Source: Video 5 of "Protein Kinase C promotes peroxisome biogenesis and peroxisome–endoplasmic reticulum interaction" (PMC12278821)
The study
The authors screen kinase inhibitors for effects on peroxisome number in cultured human cells, then examine what protein kinase C (PKC) does in peroxisome formation and in the relation between peroxisomes and the endoplasmic reticulum (ER).

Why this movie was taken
It is one of three movies of PKC-inhibited cells (Videos 4 to 6), to be compared with three untreated controls (Videos 1 to 3). Live human U2OS cells were treated with the PKC inhibitor Go6983 (1 µM, 24 h). Red is overexpressed ER-mCherry, marking the ER; green is overexpressed GFP-SKL, marking peroxisomes. It is a single two-colour panel of a small region, filmed by confocal microscopy. Frames were collected every 2 s and are displayed at 3 per second; the file holds many repeated frames (about 47 of 200 are distinct). No clock is printed and the total duration is not stated. Scale bar 1 µm.

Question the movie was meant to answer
When PKC is inhibited, where are peroxisomes relative to the ER, and how do they move over time?

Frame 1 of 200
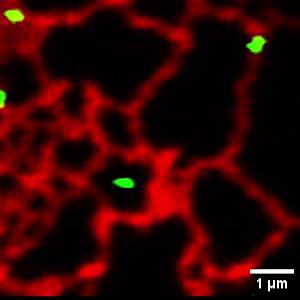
Two organelles share this thin stretch of U2OS cytoplasm. The ER is a continuous membrane network, with ER-mCherry showing slender tubules joined at three-way junctions around open cytosolic spaces, plus a denser, finely perforated region on one side. Peroxisomes, which oxidise fatty acids and handle peroxide, import GFP-SKL through its C-terminal targeting signal, so each GFP body is an import-competent peroxisome. In other work, tethers such as peroxisomal ACBD5 binding ER VAPB hold the two membranes tens of nanometres apart or closer, supporting lipid transfer and restraining peroxisome movement, while microtubule motors carry some peroxisomes over longer distances. The experiment asks whether that association and mobility differ after 24 h of PKC inhibition with Go6983.

At this moment the ER remains an intact, branched network. Of the four peroxisomes in view, one sits on a long peripheral tubule, one overlaps ER signal in a corner, and one is cut off by the edge beside ER. The fourth, about 0.5 µm long, lies within an ER mesh, with a few tenths of a micrometre of clear space around it. That gap is too wide for tethering in this plane, though ER above or below could touch it. Whether it is free or held will show in its movement.

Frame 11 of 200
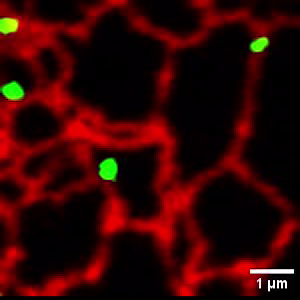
The peroxisome that lay clear of ER in its mesh is mobile and not firmly held to one ER site. If it is the same body throughout, it first moved about 0.8 µm to overlap the ER on the mesh's upper border, then turned and moved a similar distance to lie against a side wall. At roughly 2 s per step, that is about 0.4 µm/s; elsewhere, peroxisome speeds above 0.24 µm/s are taken as microtubule-dependent (PMC5888202), so brief motor pulls are likely, although the sharp turn could also come from cytoplasmic jostling. Both ER encounters could be transient contacts or chance overlap. Its broader outline probably reflects rotation or a focus shift, since growth would take far longer.

The peroxisome on the peripheral tubule behaves differently, shifting only about 0.3 µm and returning while staying beside the same tubule, as expected if it is tethered. Meanwhile the ER remodels quickly: the dense patch near the central mesh thins, and closely paired tubules appear above it. The mesh walls therefore move too, so part of the changing distance comes from the ER.

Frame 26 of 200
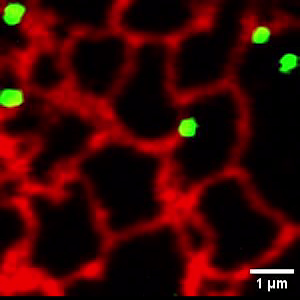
The ER is rewiring around mobile peroxisomes, so contacts are being reset from both sides. Within one step of about 2 s a new tubule comes to bridge the long peripheral mesh, and it is still there one step later, probably made by a tubule extending and fusing (atlastins do this in other work), though one sliding into focus would look similar. The paired tubules above the central mesh also merge into one band.

The peroxisome from the central mesh vanishes within one step as another body appears in the peripheral mesh, over 3 µm away. If it is the same one, it moved at nearly 2 µm/s, compatible with a motor run, but it more likely left the focal plane as a different one entered. That newcomer then shifts 0.6 to 0.8 µm per step and reaches the mesh wall. Another appears in open cytosol beyond the peripheral tubule.

The peroxisome on that tubule steps slightly off it, then returns to overlap ER near the upper junction, so its hold looks looser than I suggested. The two in the denser ER stay associated.

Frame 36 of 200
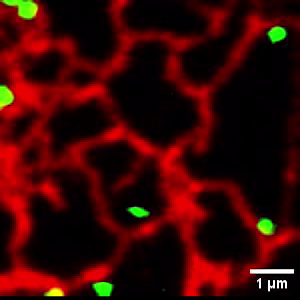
The peripheral ER mesh collapses and opens, so the landmarks around the peroxisomes are themselves short-lived. The bridging tubule I described as persisting shortens, drawing the mesh walls together; within roughly 2 s more, the outer wall loses its lower connection and leaves a short free end, probably by detachment and retraction, although tilting out of focus is possible. A free-ended tubule also projects into the mesh below and then fades, while the dense ER nearby opens into separate tubules.

One peroxisome appears beside the lower outer junction and then, if it is the same body, moves about 1.4 µm along the outer side of that ER tubule. About 0.7 µm/s fits a motor run along a microtubule parallel to the ER, so mobility and ER proximity can coexist. The peroxisome at the mesh wall leaves; the slender body now in the mesh below could be that one or a new arrival. The peroxisome near the upper junction shifts under 0.5 µm per step and stays close.

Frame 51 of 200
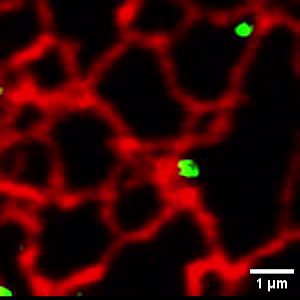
Peroxisomes are moving between ER contacts while the network reconnects around them. The body near the upper junction drifts onto its tubule over about 4 s, then moves 0.7 µm in one step to the inner side as the tubule itself swings outward. Its hold is either movable or repeatedly remade, and passage above or below the tubule is possible.

Another body comes into focus in the peripheral mesh and travels about 1.8 µm in 4 s to the dense ER patch, probably pulled by a motor. The body in the mesh below appears to cross a wall, then disappears. The pair in the denser ER has largely left view, so the lasting association I noted is not supported.

The outer wall's free end rejoins the network within about 4 s, so the detachment was brief. The small mesh beneath closes as its outer tubule straightens and merges, resembling the tension-driven ring closure described elsewhere. Without controls, none of this can be assigned to PKC inhibition.

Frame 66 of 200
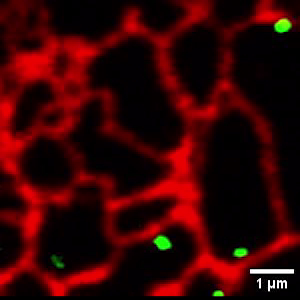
The peroxisome that reached the dense ER patch does not stay docked. If it is the same body, it moves about 1 µm into the peripheral mesh within one step, then slows to about 0.6 µm, then travels another 1.1 µm to stop just short of the lower ER tubule. That route, about 0.3 to 0.5 µm/s across open cytosol, could be a slow or interrupted motor run, so the patch contact was transient. A second peroxisome enters below the central meshes and approaches in steps of 0.3 to 0.4 µm until it touches a tubule. The one at the upper junction overlaps ER, disappears, and a similar body then appears nearby beside ER, probably after a focus change.

The ER rewires faster than these contacts settle. The outer wall swings inward and joins the inner tubule by a short bridge; the small meshes this leaves then close, so the wall meets the inner junction directly. The dense patch opens a small hole that later closes as the patch condenses into a band, consistent with membrane tension and sliding junctions.

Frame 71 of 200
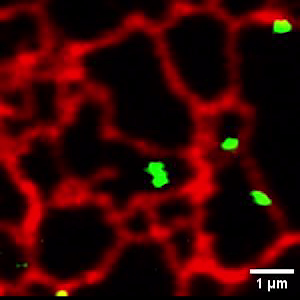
The peroxisomes reshuffle within about one sampling step while the ER subdivides around them, so most of the pairings just described do not last. The body near the lower tubule is gone from there, and an elongated one now lies against the outer tubule about 1.3 µm away. If they are the same, roughly 0.6 µm/s would fit a motor run from one ER wall to another. A further peroxisome appears at a newly closed small mesh, where faint ER now bridges the inner and outer walls. It may have arrived from another focal plane.

The body touching the lower central tubule is also gone, and a two-lobed one about 0.6 µm long occupies the mesh above. Reaching it would mean passing over or under ER. It could be a constricted peroxisome or two touching, and one frame cannot show division.

By contrast, the upper-corner peroxisome barely moves beside its ER, as a tethered one would. New cross-links split the central meshes.

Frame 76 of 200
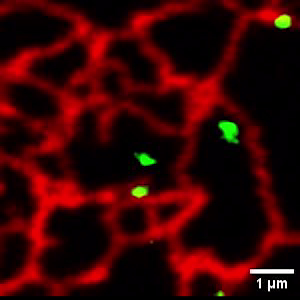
The two-lobed peroxisome resolves into two bodies about 0.7 µm apart within one sampling step: one stays in open cytosol, the other overlaps the lower ER tubule. If these are its two lobes, either touching peroxisomes parted or a constricted one finished dividing. In other work, DRP1 severs such constrictions, often near ER, but a newcomer entering focus would look similar, so I would not call this fission.

The peroxisome in the small peripheral mesh moves only about 0.3 µm, yet ends up clear of ER in this plane, mainly because the faint bridge beneath it is gone and the junction above has thickened. Its broader, tailed outline could include the body missing from the outer tubule, roughly 1.5 µm away. The upper-corner peroxisome still hardly moves and now overlaps its ER more, strengthening the case for tethering.

Around them, the lower inner wall shifts inward, enlarging the peripheral mesh, while new tubules divide the upper central mesh.

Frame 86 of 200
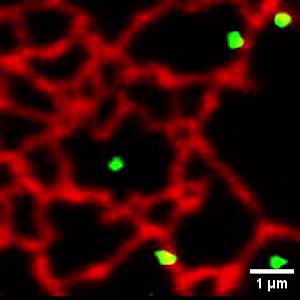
Most peroxisomes keep exchanging ER positions, but one now holds still without visible ER beside it. This central body shifts about 0.7 µm in the first step, then only about 0.1 µm in the next, roughly half a micrometre from the nearest tubule in this plane. A pause therefore need not mean ER tethering, which makes my case for the upper-corner peroxisome less firm; that one still moves only about 0.1 µm per step beside ER. Another body briefly overlaps the central mesh's upper junction, then is gone as one appears on the upper mesh wall, about 2.5 µm away. A motor run could link them, as could focal exchange. Below, a peroxisome beside a tubule shifts about 0.5 µm to overlap it.

The dense ER junction meanwhile opens into tubules, and the outer wall's attachment slides down to the inner wall, leaving a short stub. The peripheral mesh shrinks, as expected when tension moves a junction.

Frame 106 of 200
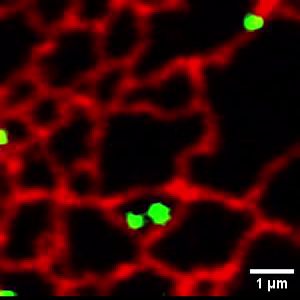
Peroxisomes in the lower central network trade ER contacts almost every sampling step, and two end side by side in one small ER mesh. If identities hold, the paused central body resumes, moving about 1.2 µm to the mesh's upper wall, then about 1.5 µm to the lower junction. Its stop was therefore temporary. Over the last step the two lower bodies go from about 1.5 µm apart to nearly touching, with a faint link between them. They probably met rather than divided, which also weakens fission as the reading of the earlier two-lobed body, although focal exchange remains possible.

Near the upper corner, one of two peroxisomes is lost from view. The remaining one shifts 0.3 to 0.6 µm per step but stays with ER, consistent with a flexible or remade hold.

The junction joining the inner and outer walls slides about 1 µm downward in roughly 2 s, as if the tubules zip together. In that same step a tubule about 1.5 µm long comes to span open peripheral cytosol, and it persists. Growth near 1 µm/s, as reported for ER elsewhere (PMC11494354), could build it in that time, but it is already full length when first seen, so an existing tubule swinging or focusing into view is equally possible.

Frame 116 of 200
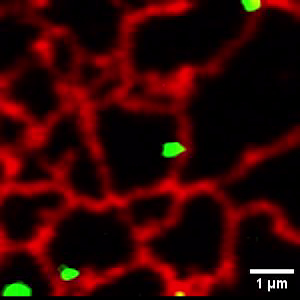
The paired peroxisomes now seem to travel together before only one remains at the ER. If the joined, lobed body in the mesh above is that pair, it moved about 1.2 to 1.4 µm in one step, passing over or under the tubule between the meshes. Shared transport would suggest the faint link is physical, through adhesion or an undivided bridge, so my preference for a chance meeting is less secure. One step later, a single tapered body lies about 0.4 µm away, its tip touching the inner wall. Its partner probably separated, left focus or lies behind it; in other work, mammalian peroxisomes touch without mixing contents.

The upper-corner peroxisome shifts about 0.4 µm, then pauses, still beside ER, as a flexible tether would allow. Other bodies enter or leave at the edges.

The lower outer ER first forms a V of two tubules, then their junction slides roughly 0.7 µm upward, as if zipping into a Y. The inner wall straightens as well, consistent with membrane tension.

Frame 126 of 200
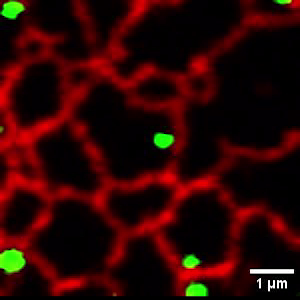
The central peroxisome lets go of the inner ER wall within one sampling step, travels about 1.2 µm across open cytosol, then reverses and comes back beside the same wall. If it is one body, about 0.5 µm/s each way suggests motor pulls in opposite directions, or cytoplasmic flow, rather than a firm tether. No partner emerges as it moves, so a hidden second peroxisome now seems less likely.

Below, a peroxisome overlaps the lower ER junction; one step later two lie on opposite sides of that tubule, about 0.7 µm apart. One is probably a new arrival, and fission is not shown. A large body near the lower edge moves about 0.7 µm, then pauses beside ER.

The dense upper junction opens into a ring, which flattens as a smaller ring appears beside it. Below, the crossed junction separates into three-way junctions joined by a short tubule, a geometry favoured by membrane tension.

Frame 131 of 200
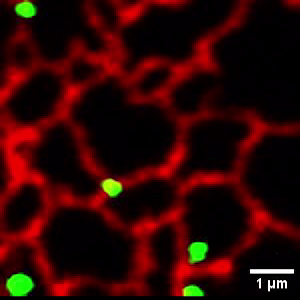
The central peroxisome's return to the inner ER wall does not become a lasting hold. If it is the same body, it leaves within about one sampling step and crosses the mesh, moving about 1.6 µm to overlap the junction at the opposite corner. About 0.8 µm/s would suit a motor run, and one frame at the junction cannot separate docking from passing over it.

The two peroxisomes flanking the lower tubule behave differently. One shifts about 0.3 µm while its tapered end points toward the ER, and the other barely moves, as flexible tethers would allow. The large lower body moves about 0.6 µm into clearer cytosol, so its pause beside ER was brief.

Meanwhile the outer tubule swings into open cytosol and a faint link joins it to the inner wall, closing a new mesh, probably by tubule extension and fusion. The outer arch below straightens, widening the mesh beside it, as tension would produce. The small upper ring loses its compact outline.

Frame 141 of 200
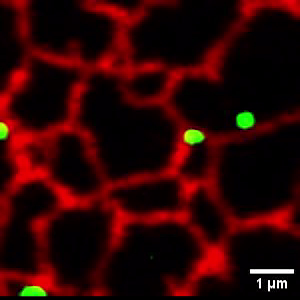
The outer ER junction slides about 1.1 µm toward the inner wall within roughly 2 s, so the mesh that had just closed shrinks sharply but stays closed. The mesh below narrows too. The link between the walls shortens rather than breaking, consistent with tension drawing the tubules together.

The central peroxisome's overlap with the corner junction was brief. It backs off about 0.5 µm into the mesh in one step, then is lost there. Meanwhile an oval body appears beside the inner wall and shifts only about 0.1 µm as it comes to overlap ER, while a rounder one appears just off the outer tubule. The oval body probably stayed and the round one is new, although the central body crossing 2 µm while the oval moved outward would fit too.

Both peroxisomes flanking the lower tubule are gone within one step, so the flexible tethers I suggested there lose support. The large lower body overlaps ER, then moves about 0.5 µm to the edge.

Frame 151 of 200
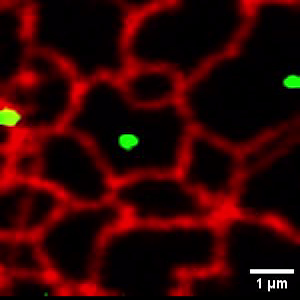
Peroxisomes pause and run away from visible ER contacts here, while a neighbouring ER mesh closes. The oval body loses its hold on the inner wall within one step. The nearest body afterwards lies about 0.7 µm away in the peripheral mesh, 0.2 µm clear of ER in this plane, so it probably let go and moved there, although the round body beside the outer tubule could have reached the same place by moving 1 µm. A lobed peroxisome also appears in the central mesh, about 0.65 µm from where one was lost earlier, so that one has more likely returned to focus. It then shifts only about 0.1 µm with roughly half a micrometre of clear cytosol around it, so again a pause does not require ER tethering in this plane. It becomes compact without separating, consistent with rotation and giving no evidence of fission. The peripheral body next moves about 2.2 µm outward in one step; if identity holds, roughly 1.1 µm/s suggests a motor run. The body at the opposite edge stays with dense ER.

The small mesh between the walls rounds up, then closes into a thick junction, consistent with tension-driven ring closure. The mesh above, which had shrunk, widens as its outer junction moves outward.

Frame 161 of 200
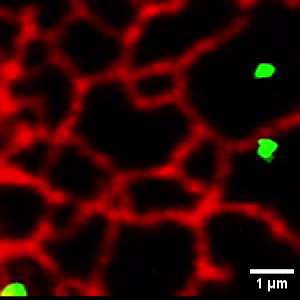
The peroxisomes change ER partners again within single sampling steps, and neither pausing nor contact lasts. The body resting in the central mesh is lost from there as one appears over the tubule between the inner wall and outer junction, about 2 µm away; at roughly 1 µm/s a motor run is possible, although the peripheral body lost at the same time could equally have come there. Another peroxisome appears in the outer cytosol, then probably moves 0.9 µm to touch the underside of the outer tubule, while the first leaves its ER site. A similar body then lies in open cytosol about 1.9 µm away. The one held at dense ER on the opposite edge also leaves view.

The faint strand beside the outer tubule disappears, probably by zipping onto it. The bent lower tubule straightens, leaving a short stub, as tension would produce, while new tubules divide an upper mesh. The thick junction stretches but does not reopen, so that mesh closure holds.

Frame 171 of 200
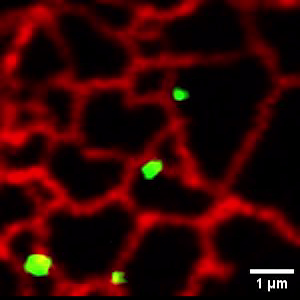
The peroxisomes change ER partners again as the network recombines meshes beneath them. The body beneath the outer tubule either crosses it, about 0.6 µm in one step, or leaves; two bodies then lie in the peripheral mesh, one touching the inner wall. By the next step, one lies just off that wall higher up and another against the upper wall of the lower mesh. Possible matches require moves of about 0.8 to 2.2 µm, so motor runs are plausible but identities uncertain. The large lower body stays beside ER for one step, then shifts roughly 0.7 µm and overlaps another tubule, so this too is an impermanent hold. A small peroxisome appears on ER nearby.

The outer tubule's inner junction slides nearly 1 µm downward, probably by zipping. A kinked lower wall then straightens, as tension would produce. The arched wall between two central meshes ends as a free tubule, joining their spaces, probably by detachment and retraction, although defocus is possible.

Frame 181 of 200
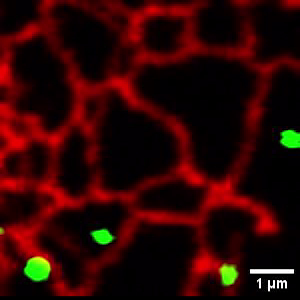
Most peroxisomes change position again, but the large lower one keeps its ER partner for two more steps, shifting only 0.3 to 0.4 µm and still overlapping ER at one side, as a flexible tether would allow. By contrast, a body in the outer cytosol moves just 0.1 µm with no ER visible beside it, another pause without contact in this plane. The central body probably moves about 0.9 µm onto a new mesh wall. It is then lost there as one appears in the lower mesh, but the small ER-associated body below could equally have supplied that arrival. Another peroxisome appears at the lower outer ER junction, probably from another focal plane.

The ER both severs and rejoins. A tubule again divides the space opened by the free arch, and the small mesh on the inner wall closes into a single smooth tubule. The lower outer tubule, continuous one step earlier, now ends in a thick tip, probably after detaching and recoiling about 0.8 µm, though defocus could hide its continuation.

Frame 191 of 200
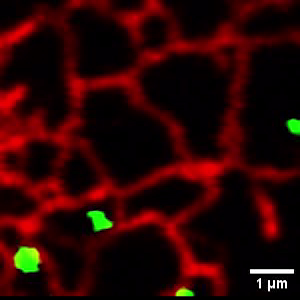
Several peroxisomes now stay close to ER while the tubules around them slide, so some associations outlast local rewiring. The large lower body moves only 0.1 to 0.25 µm per step and keeps overlapping ER at one side, so a flexible tether now looks more likely there than for its neighbours. The body in the lower mesh shifts about 0.5 µm toward a corner, then 0.25 µm, staying beside ER and becoming angular, probably by rotation. The one from the lower outer junction probably moves about 1.1 µm to the lower edge, then pauses there with ER overlapping it, so it may have exchanged one ER site for another. The outer cytosolic body, partly cut off, still lingers without visible ER.

The outer tubule's thick free end persists for both steps, supporting real detachment over defocus. A faint tubule branches from it toward open cytosol, then strengthens as its junction slides to the outer wall's base. The stub's own neck fades, probably thinning or leaving focus. The lower mesh's outer corner slides about 0.8 µm inward, consistent with tension.

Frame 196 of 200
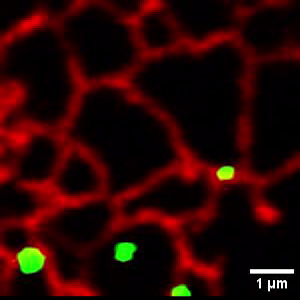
The peroxisomes that had been steady beside ER now part ways: two keep their ER and one leaves. The large lower peroxisome shifts just 0.1 µm and still overlaps ER along one side, strengthening the case for a tether there, and the one at the lower edge stays paused with ER still touching it. The body in the lower mesh probably moves about 0.9 µm into the mesh below, passing over or under a faint tubule and ending about 0.3 µm clear of ER in this plane, so the lasting association I gave it last time does not hold. The outer cytosolic body is lost as another appears on ER at the foot of the outer wall, about 1.9 µm away; a motor run near 1 µm/s or focal exchange could explain this.

The stub's neck reappears, so it was still attached, while its thick tip pulls back about 0.4 µm, consistent with continuing retraction. The thick inner junction thins and the outer wall moves outward, probably as tension redistributes membrane. None of this isolates an effect of PKC inhibition without the controls.

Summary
In this U2OS cytoplasm, import-competent peroxisomes move through an ER network that is itself constantly rewired. The movie holds 40 distinct images, so with 2 s sampling it spans about 78 s.

At the start, three of four peroxisomes lie at or beside ER and one sits clear in a mesh. By about 26 s (frame 66) some approach or touch tubules. A peroxisome in the upper corner overlaps ER in every image from 26 to 46 s (frames 66–116), while others change partners within single steps. Apparent moves of 0.5–2 µm per step fit motor runs or cytoplasmic jostling, although focal exchange leaves many identities uncertain. At 60 s (frame 151) two of three visible peroxisomes are clear of ER. Near the end, the large lower peroxisome stays at ER for several steps.

Throughout, ER junctions slide, tubules extend, reconnect and retract, and meshes close, consistent with membrane tension. ER coverage falls from about 25% to 17–20% of the region as the denser, perforated ER becomes more openly tubular.

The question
Under Go6983, peroxisomes occupy both positions: overlapping or beside ER, and in open cytosol half a micrometre or more from it. About a quarter lie more than 0.1 µm clear of ER, close to the 28% expected if the same bodies were dropped at random, so most overlaps here could be chance. In the control at the same magnification (Video 2), only 6% are clear, against 40% by chance, and peroxisomes ride with their tubules for many images. The median best-matched step is about 0.7 µm per 2 s here and 0.24 µm in that control.

This agrees with weaker peroxisome–ER association under PKC inhibition, but one region per condition cannot establish it. The ER also changes more between images here than in Video 2, and steps in the wider-field movies overlap between control (Videos 1 and 3) and treated (Videos 4 and 6). Overlap at this resolution cannot prove tethering, and ER above or below the plane is unseen. In other cells, losing the tether protein ACBD5 increases peroxisome movement (PMC5294785); nothing here reports ACBD5.

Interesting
First, some peroxisomes pause without visible ER (frames 86, 151, 181). They might be held by cytoskeleton, another organelle or out-of-plane ER. I am fairly sure of the pauses and unsure of the cause. Fast volumetric imaging with microtubule and mitochondrial markers, plus nocodazole, would separate these.

Second, the longest association belongs to a small peroxisome in the upper corner (frames 66–116), moving only about 0.1 µm per step for its first 8 s, rather than to the largest one (steady at ER in frames 181–196). Size therefore does not obviously set contact lifetime here; the ER site may matter more. Two neighbours are visible once (frame 86), so a swap is possible. Contact lifetime could be mapped against ER junctions and peroxisome size in many cells, with and without ACBD5 or VAPB.

Third, perforated dense ER opens into tubules (frame 1 against 151), and a detached tubule ends in a thick tip (frames 181–196). This may reflect changing membrane tension or sheet–tubule balance. ER brightness changes little, so fading does not explain it, but focus could contribute. Super-resolution volumes with reticulon, CLIMP63 and atlastin markers, in treated and control cells, would test it.

